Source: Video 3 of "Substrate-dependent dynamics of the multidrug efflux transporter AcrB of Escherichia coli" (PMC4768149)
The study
The authors image single fluorescent foci in living Escherichia coli to study how a multidrug efflux pump is put together. The pump has an inner membrane transporter (AcrB), a linking protein (AcrA) and an outer membrane channel (TolC).

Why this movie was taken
It is the complementation test in a set comparing cells with and without tolC. The strain (YKN17) makes AcrB fused to GFP from its own chromosomal gene and lacks chromosomal tolC; here it carries a plasmid (pKRB2100) with tolC under an arabinose promoter, induced with 100 µM arabinose. Cells lie on a poly-L-lysine-coated coverslip under TIRF illumination, which lights only the cell surface near the glass. Single greyscale panel; bright signal is AcrB-GFP, and TolC is not labelled. Acquired at 30 frames per second (33 ms exposure), about 150 frames, no printed clock. Scale bar (white, lower left) 1 µm.

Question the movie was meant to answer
How do AcrB-GFP foci behave over time in ∆tolC cells when TolC is supplied from a plasmid?

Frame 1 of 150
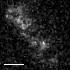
AcrB, a trimer in the inner membrane, uses the proton gradient to push drugs and bile salts out of the cell. From other work, it does this through AcrA, which bridges the periplasm to TolC, a trimeric channel in the outer membrane. Free AcrB should diffuse through the fluid inner membrane, whereas outer membrane proteins generally move very little, so an AcrB joined to TolC through AcrA should be held nearly in place. AcrB's motion can therefore report on pump assembly. Here the chromosomal tolC is gone and arabinose drives a plasmid copy, so the test is whether restored TolC anchors AcrB. TolC itself is unlabelled, and its presence must be inferred.

At the start, AcrB-GFP is unevenly distributed over the membrane facing the glass, along an oblique band about 3.5 µm long that is probably one rod-shaped cell, or two end to end. One compact, bright focus stands out toward one end, with a dimmer one beside it, while the other half holds several patches that merge into haze. The foci are probably one or a few AcrB trimers, and the haze may be mobile or crowded AcrB, or molecules deeper in the fading illumination. A single 33 ms exposure cannot separate anchored from drifting pumps; focus persistence in later frames will.

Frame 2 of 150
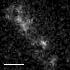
The brightest AcrB focus holds its place across this 33 ms step: its centre shifts only about 60 nm, and it is no wider than before. That fits a pump tethered through AcrA to TolC, but only weakly. An inner membrane protein diffusing at 0.1 µm²/s, the fast end of the 0.01–0.1 µm²/s reported for bacterial membrane proteins [PMC3485324] and probably fast for a large trimer, would move only about 0.1 µm in one frame, so a free trimer could also stay this close by chance.

The dimmer neighbouring focus loses its compact peak, and a weak spot lies about 0.1 µm away. This could be a mobile AcrB taking one diffusive step, but GFP blinking or photon noise would look the same. In the other half of the band, AcrB still occupies the same general region while its fine pattern is redrawn. With so few photons per exposure, that reshuffling is not evidence of movement. Anchoring has to be judged over many frames.

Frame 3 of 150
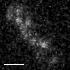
The brightest AcrB focus remains at the same site for a third exposure, about 67 ms after the start. Its light looks grainier, but as a whole it is no wider than before, and its centre, displaced about 60 nm in the last exposure, is back within roughly 10 nm of where it began. A pump held by TolC should scatter like this around a fixed point, because so few photons reach the camera. At the diffusion rate assumed earlier, though, free AcrB would travel only about 0.16 µm in this time, and less if it is slower, so anchoring is still not shown.

A fainter AcrB patch beyond this focus, near the end of the band, also stays roughly in place. Between the bright focus and the hazier half, weak AcrB signal now fills much of the previously dim stretch. Mobile pumps may be passing through the illuminated membrane there, but blinking or photon noise could produce the same one-frame change, so I would not call it movement.

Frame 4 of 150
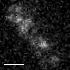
AcrB keeps its main sites at about 100 ms: the brightest focus is within roughly 50 nm of its last position, the patch near the end of the band remains, and one focus in the hazier half also stays within about 0.1 µm. Several sites holding together is a little more suggestive of TolC anchoring than one focus alone. At the diffusion rate assumed earlier, however, a free trimer would typically have moved only about 0.2 µm since the start, and new trimers could replace departing ones within a blurred patch.

Elsewhere in the hazier half, two AcrB patches that looked separate now merge into a broader area. Mobile pumps between them could do this, but so could a few extra photons from crowded, stationary ones. Part of the weak signal that filled the dim stretch in the last frame has already faded, which makes flicker a likelier explanation there than a lasting redistribution of AcrB.

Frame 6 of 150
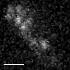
AcrB keeps returning to the same membrane sites up to about 167 ms, as expected if many of these pumps are coupled to immobile TolC. The brightest focus stays within roughly 50 nm of where it was, though it is dimmer and more ragged now. In the hazier half, two foci and a weaker patch beside them each reappear within about 0.1 µm. At the diffusion rate assumed earlier, a free trimer would typically have moved about 0.26 µm since the start, so shared persistence now favours tethering slightly more. Slower diffusion, or exchange of trimers within crowded patches, could still explain it.

The broad area in the hazier half has resolved back into a compact focus and its neighbour, so the apparent merging was probably flicker rather than AcrB moving between sites. The patch near the end of the band has faded in this exposure; AcrB may have left, but GFP blinking, bleaching or too few photons are equally possible.

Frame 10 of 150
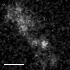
At about 300 ms, AcrB is still held at the brightest site, and this is the strongest sign so far of anchoring through AcrA to TolC. The focus stays within about 0.1 µm of the same place throughout the interval and is compact and bright again at its end, whereas at the assumed diffusion rate a free trimer would typically have moved about 0.35 µm since the start. A weaker AcrB site about 0.5 µm away, toward the hazier half, also becomes clearer again. The patch near the end of the band returns almost immediately where it was, so its earlier fading was probably blinking or too few photons, not AcrB leaving.

In the hazier half, the two compact foci lose their sharp peaks, although AcrB signal remains around both sites. Some pumps there may be mobile or only briefly coupled, but bleaching, blinking or overlapping molecules could equally explain it. Without a tolC-free comparison here, TolC's role remains an inference.

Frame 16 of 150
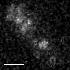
By about 500 ms, AcrB still occupies the same site at the brightest focus, which strengthens the case for anchoring through AcrA to TolC. The focus is visible in every exposure of this interval, with its centre within about 0.1 µm, whereas at the assumed diffusion rate a free trimer would typically have moved about 0.45 µm since the start. Its light now spreads over more than 0.4 µm; because similar broadening came and went before, few photons or several neighbouring trimers explain it better than release. The weaker neighbour and the patch near the band's end also persist, though they flicker.

In the hazier half, AcrB persists together at three sites about 0.35–0.5 µm apart. Which one looks sharpest changes from exposure to exposure, but none gives way to another, and two are sharp again now. This weakens my earlier suggestion that pumps there were mobile or briefly coupled: photon noise over largely stationary AcrB now seems likelier, though trimers exchanging among crowded sites, or confinement without TolC, could look similar.

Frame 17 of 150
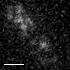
AcrB has not visibly redistributed over this single 33 ms step, to about 533 ms. The brightest focus keeps its centre within roughly 50 nm while its light, spread over nearly 0.5 µm a moment ago, gathers into a smaller, dimmer core. That quick reversal supports the view that the broadening was not release from TolC, since a freed trimer would be expected to wander off rather than restore the focus at the same place.

In the hazier half, AcrB still marks the same three sites within about 0.1 µm. One has become a broader patch, and another shows two peaks about 0.2 µm apart. GFP light from one trimer already blurs to about that width, so the split is probably photon noise rather than two pumps separating. The patch near the band's end is faint and diffuse again, as in its earlier flickers. One step adds little to the anchoring case.

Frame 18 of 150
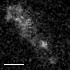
AcrB at the brightest focus is still held at about 567 ms: its centre stays within roughly 50 nm, and it is compact and somewhat brighter again. The patch near the band's end also regains a clearer core at its old site, so its last fading was again probably flicker. Both fit pumps tethered through AcrA to TolC, though one more exposure adds little.

The hazier half behaves differently. The broad AcrB patch there loses its outline, the neighbouring peak reappears about 0.1 µm away, and weak signal now runs more continuously along this half. One diffusive step at the assumed rate is also about 0.1 µm, so untethered trimers could blur a patch this quickly, perhaps as a mobile pool alongside anchored pumps. They are unlikely to have crossed between sites 0.3–0.4 µm apart in 33 ms. Since similar merging reversed earlier, blinking and photon noise over crowded AcrB remain the simpler explanation.

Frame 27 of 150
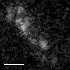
AcrB at the brightest focus is still confined at about 867 ms, by which time a trimer diffusing at the assumed rate would typically have moved nearly 0.6 µm, and about 0.2 µm even at the slow end reported for such proteins. The focus appears in every exposure of this 300 ms interval, with its centre within about 0.1 µm, so tethering through AcrA to TolC is now a better explanation than slow chance drift. Confinement independent of TolC remains possible. The weaker neighbour fades and returns near its old site; the patch near the band's end holds, and looks a little dimmer in the last two exposures.

In the hazier half, the strongest AcrB signal now lies 0.4–0.5 µm from its earlier peak, but this is not one pump travelling. The site that looks brightest now was already occupied, and the earlier one keeps nearly its full signal. Photon noise over several retained AcrB groups fits better than a hop, perhaps with a mobile pool between them.

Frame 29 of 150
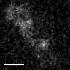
AcrB at the brightest focus remains confined at about 933 ms, still the behaviour expected of a pump held through AcrA to TolC. Its centre stays within roughly 50 nm over both exposures, which extends the anchoring case only slightly.

In the hazier half, one of the three AcrB sites, the one nearest the far-end patches, loses nearly half its light in a single exposure and recovers little in the next. The drop is larger than its earlier flicker, so some of its GFPs may have bleached or blinked off, or AcrB may have left; later exposures must decide. At the brightest of the three, AcrB first holds its place, then loses its compact peak while another peak brightens about 0.3 µm away. One trimer probably did not make that jump: weaker AcrB signal was already present at the second site, and some remains at the first. The patch near the band's end fades again, as in its earlier reversible flickers, so this does not yet show that AcrB has left.

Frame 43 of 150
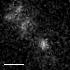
AcrB at the brightest focus stays confined to about 1.4 s, adding nearly half a second to the case for tethering through AcrA to TolC. Its centre remains within about 0.1 µm throughout and ends within roughly 50 nm of where it began, whereas a trimer at the assumed diffusion rate would typically have moved about 0.75 µm since the start. The focus spreads and dims partway through, then is bright again at the same place, so its GFP shows no lasting loss from bleaching or departure.

The hazier half does lose signal. The AcrB site that dimmed in the last note recovers only partly, then declines to about half its original brightness. The two middle sites beside it do not brighten in compensation, so bleaching is a better guess than AcrB moving to a neighbour, though departure is possible. Two patches at the far end keep reappearing near their old positions. The patch near the opposite end returns for a moment, but for most of the interval it is dimmer than at the start. The weak neighbour of the brightest focus is indistinct now, but it has returned from such fades before.

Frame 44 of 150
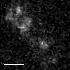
AcrB shows no clear redistribution over this 33 ms step, to about 1.43 s. The brightest focus dims and breaks into a sharp peak and a fainter one about 0.2 µm away, but the pair stays centred within roughly 50 nm of the old position. Since one trimer's GFP light blurs over about that distance, too few photons explain the split better than a pump coming free of TolC.

Elsewhere, AcrB signal recovers at the two sites in the middle of the hazier half, so their dimness in the last exposure was probably photon noise. The third site, toward the far end, does not recover with them, which makes its loss look more lasting. The thin streak at one middle site is narrower than GFP light can be focused, so it is not a pump's track. The patch near the opposite end also regains a core at its old site. This recurrence fits tethered pumps, though mobile AcrB refilling the same areas is not excluded.

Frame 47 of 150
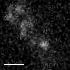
AcrB at the brightest focus remains confined at about 1.53 s, consistent with a pump still held through AcrA to TolC. Its two peaks merge into one core in the next exposure, and that core stays within roughly 50 nm over the remaining two, which supports reading the split as too few photons rather than release. The weaker AcrB site about 0.5 µm away, indistinct two notes ago, is visible again in all three new exposures, so its AcrB had probably blinked or been lost in noise rather than left.

In the hazier half, the two far-end patches persist, and so do the two middle sites, whose combined light stretches over about 0.4 µm. The third site between them and the far end now barely stands above the haze, probably because its GFPs have bleached, though AcrB may have left; no path away from it can be followed. The patch near the opposite end is very faint in the last exposure; its earlier recoveries mean departure or complete bleaching cannot yet be claimed there.

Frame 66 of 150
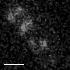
AcrB at the brightest focus is still confined at about 2.17 s, when a trimer at the assumed diffusion rate would typically have moved about 0.9 µm. Its centre stays within roughly 0.1 µm, as tethering through AcrA to TolC predicts. The focus is bright until about 2.03 s, then markedly dimmer in three of the last four exposures, without shifting. Some of its GFPs may have bleached or blinked, or one of several trimers may have left; earlier fades reversed, so later frames must decide.

The patch near the end of the band reappears early and then weakens again, so its near-complete fading in the last note was not final loss of AcrB. The two far-end patches and the two middle sites persist. The third site of the hazier half stays at haze level throughout, while its neighbours gain nothing, so that loss has lasted for over half a second. A weak bridge toward the brightest focus appears briefly: mobile pumps could cause it, but so could noise, and no path is traceable.

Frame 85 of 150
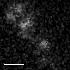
AcrB at the brightest focus stays confined to about 2.8 s, when a trimer at the assumed diffusion rate would typically have moved just over 1 µm. Its centre remains within roughly 0.1 µm, as expected if AcrA couples it to TolC. The dimming in the last note has lasted: through this interval the focus averages about a quarter less light than before it, at the same position. The abrupt drop suggests that some of its GFPs bleached, although one of several trimers may have left. The AcrB that remains is still held.

A second AcrB site, in the middle of the hazier half, behaves similarly. Its core recurs within about 0.1 µm for most of this interval and now equals or outshines the dimmed focus, so confinement is not unique to one pump or cluster. In the latest exposure its light stretches toward the neighbouring site; such blurring has reversed before. The far-end patches persist. The patch at the opposite end sinks nearly to the haze from about 2.4 s, apart from one brighter exposure, probably by bleaching or departure. The weak neighbour of the brightest focus remains, but dims late in the interval.

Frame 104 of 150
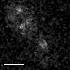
AcrB at the brightest focus remains confined to about 3.43 s, by which time a trimer at the assumed diffusion rate would typically have moved about 1.2 µm. Its centre stays within roughly 0.1 µm while its light flickers around the lower level reached earlier, which fits a smaller number of fluorescent pumps still held through AcrA to TolC.

In the middle of the hazier half, AcrB remains at both neighbouring sites, 0.3–0.4 µm apart. One dims for several exposures and regains its peak in the last, while the other stays nearly steady, so the two do not trade light as they would if one group of pumps hopped between them. Photon noise or brief blinking of retained AcrB is likelier.

The weaker neighbour of the brightest focus loses most of its remaining light, more gradually than a single pump switching off. Bleaching of a few GFPs or uncoupling could explain that. At the opposite end, the old patch is gone; the faint signal there now lies about 0.4 µm from it, and brightens slightly from about 2.9 s. It may be another AcrB, or one that moved and was held again, but no path joins them. Of the two far-end patches, one sharpens in place and the other fades for one exposure.

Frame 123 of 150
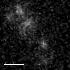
AcrB at the brightest focus is still confined at about 4.07 s, when a trimer at the assumed diffusion rate would typically have moved about 1.3 µm. Its centre stays within roughly 0.1 µm while it weakens midway and ends as a smaller compact core, as expected of pumps held through AcrA to TolC.

In the middle of the hazier half, one AcrB site brightens for about a third of a second, peaking near 3.6 s, then falls back. Its neighbour, 0.3–0.4 µm away, neither dims as it rises nor gains as it falls. The apparent shift toward the neighbour at the end is therefore loss of light at the first site, not transfer of trimers. A mobile AcrB pausing there briefly could cause the rise, as could GFP returning from a dark state; no trimer can be followed in or out.

The far-end patch that had faded to haze returns in the next exposure, so that fade was noise or blinking. Faint AcrB persists at the opposite end, at the newer position rather than at the lost patch.

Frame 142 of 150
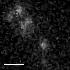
AcrB at the brightest focus remains confined to about 4.7 s, when a trimer at the assumed diffusion rate would typically have moved about 1.4 µm. The focus appears in every exposure shown, with its centre within roughly 0.1 µm, while its outline breaks up and gathers again. Its average brightness is steady, so no further loss of GFP is evident here. This continues to fit a pump, or a few, held through AcrA to TolC.

In the middle of the hazier half, AcrB first looks diffuse, then marks both neighbouring sites at once, about 0.4 µm apart, and still spans both at the end. Both keep nearly constant average light, so two retained groups seen through photon noise explain the changing outline. A few mobile trimers could still pass between them unseen.

The two far-end patches also persist near their old sites, while the opposite end keeps only faint AcrB signal. The weaker neighbour of the brightest focus has not returned. Confinement is thus shared by several sites, whereas its dependence on TolC can only come from comparison with tolC-free cells.

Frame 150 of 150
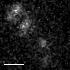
AcrB at the founding bright focus is still confined when the movie ends at about 5 s, its centre within roughly 0.1 µm throughout this last quarter-second. The final exposure shows a compact focus at its recent brightness. It remains below its brightness of the first two seconds, and parts of the hazier half now outshine it because they have lost less.

In the middle of that half, AcrB marks two sites, blurs into haze at frame 146, gathers between them one exposure later, and ends as two peaks only about 0.2 µm apart. Reappearance within the same area favours retained groups seen with few photons, though mobile trimers could contribute. The two far-end patches persist, and faint AcrB recurs at the opposite end.

Over the whole movie, AcrB sites dim or vanish in place but seldom move. The brightest focus wanders no more over 4 s than between two exposures. In the companion movie of ∆tolC cells, AcrB foci rearrange within about a second, while tolC+ cells keep their pattern as here. That supports plasmid-supplied TolC anchoring AcrB through AcrA, though each condition is represented by one cell or pair.

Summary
AcrB is the proton-driven transporter in the inner membrane. From other work, AcrA couples it to TolC in the outer membrane, where proteins move little while inner membrane proteins generally diffuse freely [PMC5852019], so a joined AcrB should stop wandering. Here AcrB-GFP lies unevenly along probably one rod-shaped cell, or two end to end. The brightest focus stays within about 0.1 µm from 0 to 5 s. Its centre scatters by only about 20 nm along each axis between exposures, and no more over 4 s than over 33 ms. A free trimer would typically have moved about 0.45–1.4 µm in 5 s at the 0.01–0.1 µm²/s reported for bacterial membrane proteins [PMC3485324]. Two far-end patches and two middle sites 0.3–0.4 µm apart also keep their places. What changes is mainly brightness. A third site in the denser half fades to haze between about 0.9 and 1.6 s, the brightest focus drops by a quarter or more near 2.1 s and stays lower, the patch at the opposite end is lost by about 3 s, and the weak neighbour by about 3.5 s. The system looks like pumps mostly held in place while their GFP bleaches, perhaps with a mobile minority.

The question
AcrB-GFP foci remain largely stationary when plasmid tolC is induced, as restored anchoring through AcrA predicts. The brightest focus shows this best, at nearly the same site in frames 1, 10, 29, 66 and 150. The paper's companion movies supply the comparison. In ∆tolC cells without the plasmid, AcrB foci move and rearrange: the fluorescence pattern keeps a correlation of only about 0.3 after 1.3 s, against about 0.9 both here and in tolC+ cells. Several foci there moved at roughly 0.02–0.03 µm²/s, a crude estimate. Plasmid TolC therefore appears to restore the tolC+ behaviour. The limits are that TolC is unlabelled, each movie shows one cell or pair on a coated surface, and exchange of trimers within a crowded site could look stationary. Tracking over many cells would settle it.

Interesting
First, AcrB at the brightest focus loses a quarter or more of its light abruptly at about 2.1 s without moving. Bleaching of one of several GFPs is likeliest, so the site probably holds more than one GFP; one trimer already carries three. I have moderate confidence. Counting bleaching steps and co-imaging labelled TolC would test whether several pumps share the site.

Second, AcrB at three sites is lost for the rest of the movie: one in the denser half, the weak neighbour and the end patch. Neighbouring sites do not brighten in compensation, so I favour bleaching over uncoupling from TolC, with low to moderate confidence. After the end patch is lost, a faint spot brightens about 0.4 µm away, so release and recapture there is possible. Longer, dimmer recordings would help: bleaching should slow with less light, while uncoupling should not.

Third, AcrB at the paired middle sites seems to trade brightness, but the two do not rise and fall in opposition. One brightens for about a third of a second near 3.6 s while the other stays level. A mobile trimer pausing there, or GFP recovering from a dark state, could explain that, with low confidence. Sparse photoactivatable AcrB tracking would reveal any arrivals.

